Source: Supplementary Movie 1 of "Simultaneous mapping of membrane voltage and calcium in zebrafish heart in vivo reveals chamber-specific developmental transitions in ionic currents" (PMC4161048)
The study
The authors built CaViar, a fusion of the far-red voltage indicator Arch(D95N) and the green calcium indicator GCaMP5G, and made a transgenic zebrafish line expressing it under the heart-specific cmlc2 promoter. They image voltage and calcium in the hearts of living embryos at several ages and test ion channel blockers.

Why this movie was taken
It introduces the transgenic line. It is a single-panel view of an embryo carrying cmlc2:CaViar, showing GCaMP5G fluorescence (brighter when calcium rises). The embryo is in grey, with a cyan signal overlaid; the cyan is probably the GCaMP5G signal or its change, but the colour code is not stated. The embryo's age, and whether blebbistatin (used in other recordings to stop contraction) was present, are not given for this movie. The printed clock runs from 0.10 to 20.00 s over 200 frames, about 0.1 s apart. The scale bar is unlabelled; the related figure gives 50 µm, but it is unsure that this applies here.

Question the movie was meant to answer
Where in the embryo is the reporter signal seen, and does it change over time?

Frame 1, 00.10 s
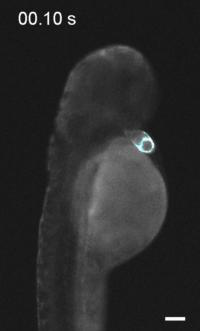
The heart of this zebrafish embryo sits between the head and the yolk, and its muscle cells are the only ones expected to make CaViar, because the cmlc2 promoter is active in cardiomyocytes. The frame fits that: strong reporter signal is confined to this small organ, while the faint glow of yolk and skin is probably autofluorescence.

In embryonic zebrafish hearts, pacemaker cells at the inflow end start an action potential that crosses the atrium, slows at the atrioventricular canal and then excites the ventricle. Depolarisation opens L-type calcium channels, the calcium that enters drives contraction, and pumps and exchangers clear it so the muscle relaxes. GCaMP5G should therefore brighten and dim with each beat. The movie asks whether it does so here, and only in the heart; the voltage half of CaViar is not shown.

At this moment the myocardium of one chamber forms a bright ring around a dark lumen, its thin wall brightest where seen edge-on. A dimmer compartment adjoins it on the side toward the body, probably the other chamber; I would guess ventricle for the ring and atrium for its neighbour. The ring may be holding high calcium, but more reporter or more muscle in the light path would look the same, so one frame cannot settle the phase of the beat.

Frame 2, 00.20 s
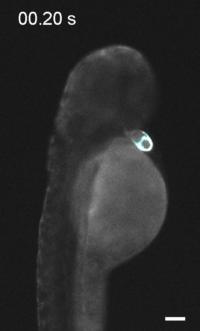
The ringed chamber is contracting. Within 0.1 s its outer wall has drawn in toward the body, its lumen has shrunk by more than a third, and its wall has become thicker and brighter all round. This is what systole should look like: calcium entering the cardiomyocytes releases the actin-myosin machinery, the cells shorten, and the chamber squeezes down on its blood. Contraction was therefore not fully blocked in this embryo.

The brightening fits a GCaMP5G calcium rise, but shortening also packs more reporter into the light path, and the brightest wall looks close to saturation, so calcium and geometry cannot be separated here.

The neighbouring compartment does not widen as the ring shrinks: its dim lumen becomes rounder and, if anything, smaller, with no comparable brightening. An atrium refilling while the ventricle ejects should have grown, so this step does not yet support the guess of atrium and ventricle. The bright boundary muscle pushing toward the body may also hide part of it. Yolk, head and trunk stay steady, so the change belongs to the heart.

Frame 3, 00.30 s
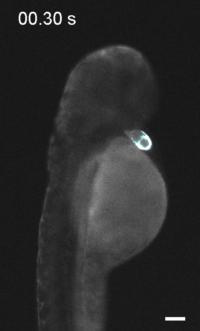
The ringed chamber is still contracting at its outer end while the muscle beside the boundary is already letting go. Its outer wall has moved further toward the body and stays near saturation, but the wall facing the neighbouring compartment is thinner and about a fifth dimmer, and the lumen has shifted toward that side. Probably the cardiomyocytes there are starting to lengthen as calcium is pumped back into the sarcoplasmic reticulum or exchanged out of the cell, but tilting of the chamber could also thin that wall. Near-saturation of the outer wall would hide a modest calcium fall.

The neighbouring compartment is no wider, and probably slightly smaller, yet its side walls have brightened into patchy edges. This could be a weak calcium rise with contraction of its own muscle, as an atrium would show at some point in the cycle. It could equally be the ring's bright side walls sliding toward the body and overlapping it, and one step cannot separate the two.

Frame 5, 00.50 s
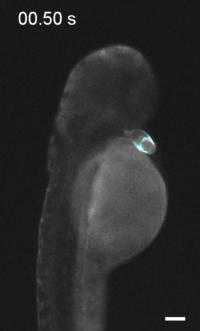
The ringed chamber has finished squeezing and refilled, and its next calcium rise has probably begun. At 0.40 s the boundary wall was already dim and the lumen open beside it, while the outer end was still drawn in and near-saturated. Now the outer end has moved back away from the body and its wall has lost about half its brightness. Stretching thins the wall, but this same chamber was brighter all round when almost as expanded at 0.10 s, so geometry alone is a poor explanation: calcium has probably fallen there last, as pumps and exchangers clear it.

Both sides of the boundary have meanwhile brightened again. They had dimmed by 0.40 s, so this is not slow recovery from the last beat but more likely the start of the next one. Calcium then falls first and rises first beside the neighbouring compartment, as expected of a ventricle excited through the atrioventricular canal, although overlapping walls could add brightness there.

The neighbouring compartment was widest at 0.40 s, before the outer end had let go, and its clear lumen is flatter now that the boundary is brightening. Its side walls have dimmed, so their brightening at 0.30 s was brief.

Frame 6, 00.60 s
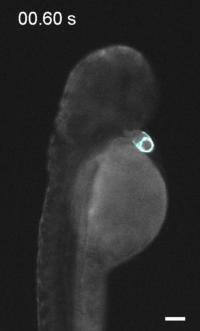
The ringed chamber is now firing all the way round: its cardiomyocytes have gone from a faint outer end to near-saturated GCaMP5G within 0.1 s. The outer wall has drawn in only modestly and the lumen has become smaller and rounder, so packing of reporter is unlikely to explain so large a rise. Calcium entry into those cells, driving early contraction, probably does.

The order supports a travelling wave. The boundary was already bright at 0.50 s and the outer end was not, so calcium has spread from the boundary outward, as expected of a ventricle excited through the atrioventricular canal.

The neighbouring compartment has become smaller as the boundary brightened and the ring began to contract. That suits an atrium that has just emptied into the ventricle, though the bright boundary muscle may also hide part of its lumen. The chamber now resembles a stage between 0.10 and 0.20 s, suggesting a beat of roughly 0.4–0.5 s, though sampling is coarse.

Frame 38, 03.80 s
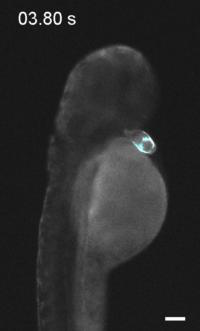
The heart is still beating in the same pattern after several cycles, with no sign of slowing or lost signal: the ringed chamber returns to a similar state about every 0.47 s, just over two beats per second. Regular pacing this steady suggests that its cardiomyocytes are clearing the calcium of each beat before the next begins.

The order within a beat again supports a wave running from the boundary to the outer end. After contraction, GCaMP5G dims first near the boundary while the outer end stays brighter. Here, 0.1 s later, both sides of the boundary have brightened again as the outer end fades and the lumen opens. This suits a ventricle excited through the atrioventricular canal, though wall overlap there could add brightness.

The neighbouring compartment is more open just before this and looks shortened now, as if emptying into the ring. Its own calcium rise remains unclear. Bright reporter signal stays confined to the heart.

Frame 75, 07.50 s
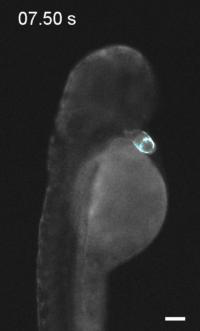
The heart has kept its rhythm and conduction order: the ringed chamber, probably the ventricle, is back almost exactly in the state it had 3.7 s ago, with bright walls at the boundary and a fading outer end. That fits eight beats of about 0.465 s each, near 130 per minute, though sampling is too coarse to exclude small variation.

Each beat is asymmetric. The outer-end myocardium brightens from faint to near-saturated in about 0.1 s, then stays bright for roughly 0.3 s before fading. The boundary muscle fades about 0.1 s sooner, and begins to brighten again only once the outer end is dim. Fast calcium entry followed by slower removal would do this, although the related sensor GCaMP3 prolongs calcium signals in beating cardiac myocytes (PMC4630588) and saturation may flatten the peak, so true calcium probably falls sooner.

The neighbouring compartment is small through most of the ring's contraction, opens late in it and flattens as the next beat starts. An atrium filling late and emptying just before the ventricle fires would do this. It stays dim apart from a slight mid-contraction brightening of its walls, perhaps because they are thin or less well in focus. Peak reporter brightness shows no obvious bleaching.

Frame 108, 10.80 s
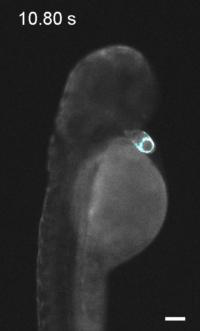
The ventricle-like chamber is still beating regularly, and is now caught slightly later in the beat than at 7.50 s. Then, GCaMP5G was bright mainly at the boundary and side walls; now its signal has also strengthened around the outer end, closing the ring around a rounder lumen. A steady 0.465 s period predicts a shift of about 0.05 s, so the two frames resemble successive steps of one calcium rise. That strengthens the case for excitation spreading from the boundary outward, although wall movement could contribute.

The chamber also has a brief relaxed phase: 0.1 s ago the boundary and the outer end were both dim and the lumens were open, with only the side walls bright. The neighbour has since become smaller, consistent with atrial emptying, but it still shows no clear calcium transient of its own. Peak signal remains strong and restricted to the heart.

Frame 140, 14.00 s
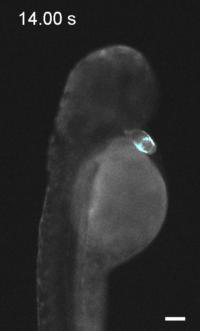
The ventricle-like chamber is at the start of a new beat, slightly earlier in the cycle than at 10.80 s. GCaMP5G is bright in its side walls and in two patches beside the boundary, while the outer end is faint and the lumen open. The patches probably mark ventricular muscle on either side of the atrioventricular canal, the expected entry point for excitation, although overlapping chamber walls could brighten them.

A period near 0.46 s still accounts for the phase, so rhythm has held. Assuming beats are alike, those half a second apart give three steps: almost all the wall dim, then the boundary bright, then the whole ring bright, all within about 0.1 s. The wave therefore crosses the chamber faster than this sampling can follow, and the brief relaxed stage can fall between frames.

The neighbour is larger than at 10.80 s, as expected of an atrium that has not finished emptying, but still shows no clear calcium rise. Bright signal remains confined to the heart.

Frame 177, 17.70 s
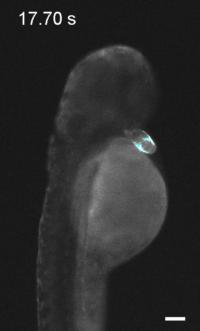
The heart is still holding its rhythm: eight beats of about 0.465 s have brought the ventricle-like chamber back to nearly the same point as at 14.00 s. GCaMP5G is again bright in two patches flanking the boundary and in the side walls, while the outer end is faint and its lumen open. Calcium therefore again seems to rise first near the atrioventricular canal, and just 0.1 s ago the pattern was reversed, with the outer end still bright from the last beat and the boundary dim.

The neighbour is about the size it was at 14.00 s, so it too has returned to the same point of its cycle. Its clear lumen has flattened over the last 0.1 s while the ventricle-like chamber is open, consistent with active atrial contraction before ventricular contraction, although suction from the relaxing ventricle could help. Active contraction would need an atrial calcium rise, yet none is clear, so its thin or out-of-focus wall may be hiding it. Bright, rhythmic signal remains confined to the heart.

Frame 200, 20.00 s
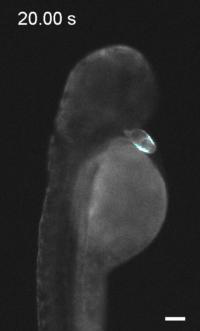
The heart is caught between beats as the movie ends. The ventricle-like chamber is relaxed: its lumen is open and elongated, its outer end is faint, and the two patches beside the boundary, bright at 17.70 s, are now dim. GCaMP5G stays strong only in the side walls, especially next to the yolk, where slow recovery or simply more muscle seen edge-on could hold the signal. The neighbour is wide open, as expected of a filled atrium about to empty, but still shows no clear calcium rise.

This moment is about 0.03 s earlier in the cycle than 17.70 s, which is what five beats of a steady 0.465 s predict. Over the whole movie beats keep that timing to within about 0.02 s, so the pacemaker shows no measurable drift.

Over 20 s, strong signal has stayed in the heart and risen and fallen with each beat, without obvious fading. Cardiac calcium cycling is the likeliest driver, although motion contributes and the atrial transient remains unresolved.

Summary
The embryonic heart works as two pumps in series, with electrical excitation opening calcium entry, calcium driving shortening, and calcium removal allowing refilling. In this embryo the ringed chamber, probably the ventricle, went through that cycle every 0.465 s, about 129 beats per minute. Roughly 43 similar cycles fit in the 20 s, keeping time to within about 0.02 s, with no pause, drift or fading.

Within a beat, GCaMP5G brightened first beside the boundary with the neighbouring chamber (0.50, 14.00 s), then around the outer end about 0.07 s later (0.60 s), as the chamber contracted (0.20 s). Relaxation ran the same way: the boundary dimmed first (0.40 s), and the outer end stayed bright for roughly 0.3 s, dimming last as its lumen reopened (0.50 s). At 20.00 s the chamber was relaxed, with only its side walls bright.

The neighbour, probably the atrium, stayed small through most of the ring's contraction (0.20, 0.30 s), opened late in it (0.40 s) and flattened as the next beat began. This could be late atrial filling and then emptying, but it is not a clean alternation, and bright boundary muscle may hide part of the lumen. No clear atrial calcium transient appeared. Chamber identities rest on position and conduction order, not on a chamber marker.

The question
Strong, changing reporter signal is seen only in the heart, mainly in the wall of the ventricle-like chamber; the steady faint glow of head, trunk and yolk is probably autofluorescence or background. The movie answers the location part clearly at the organ level (every frame, such as 0.10 and 20.00 s), but it does not resolve single cells or show atrial expression well.

The signal clearly changes over time, cycling with each beat throughout. Whether that change is calcium is answered only partly. The outer end going from faint to near-saturated between 0.50 and 0.60 s, with little inward movement, favours calcium, but motion and saturation prevent measuring it. Voltage is not shown.

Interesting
The calcium rise seems to start near the presumed atrioventricular boundary and reach the outer end within about 0.1 s. In other zebrafish at 48 hours, ventricular calcium activation likewise runs linearly from the atrioventricular canal toward the outflow tract, before a fast conduction network develops (PMC2430899). I am moderately confident, since overlapping walls could mimic it. Imaging blebbistatin-treated hearts at over 100 frames per second, with voltage, would test it.

The presumed atrium moves rhythmically but stays dim, with only a slight mid-contraction brightening of its walls that the ring's moving walls could mimic. In another recording from this study both chambers carry the reporter, and the thin-walled chamber's calcium signal rises before the thick-walled one's. A thin wall, poor focus or a weaker or smaller signal in this embryo could therefore explain the dimness, and a general lack of atrial expression is less likely. Light-sheet imaging with an atrial marker would separate these.

The side walls, especially next to the yolk, stay bright when the outer end and boundary are dim (20.00 s). Those cardiomyocytes may clear calcium more slowly, or more muscle may simply lie edge-on. I lean toward geometry, with low confidence. A ratiometric indicator, which cancels most motion in beating zebrafish hearts (PMC11118826), would test this.

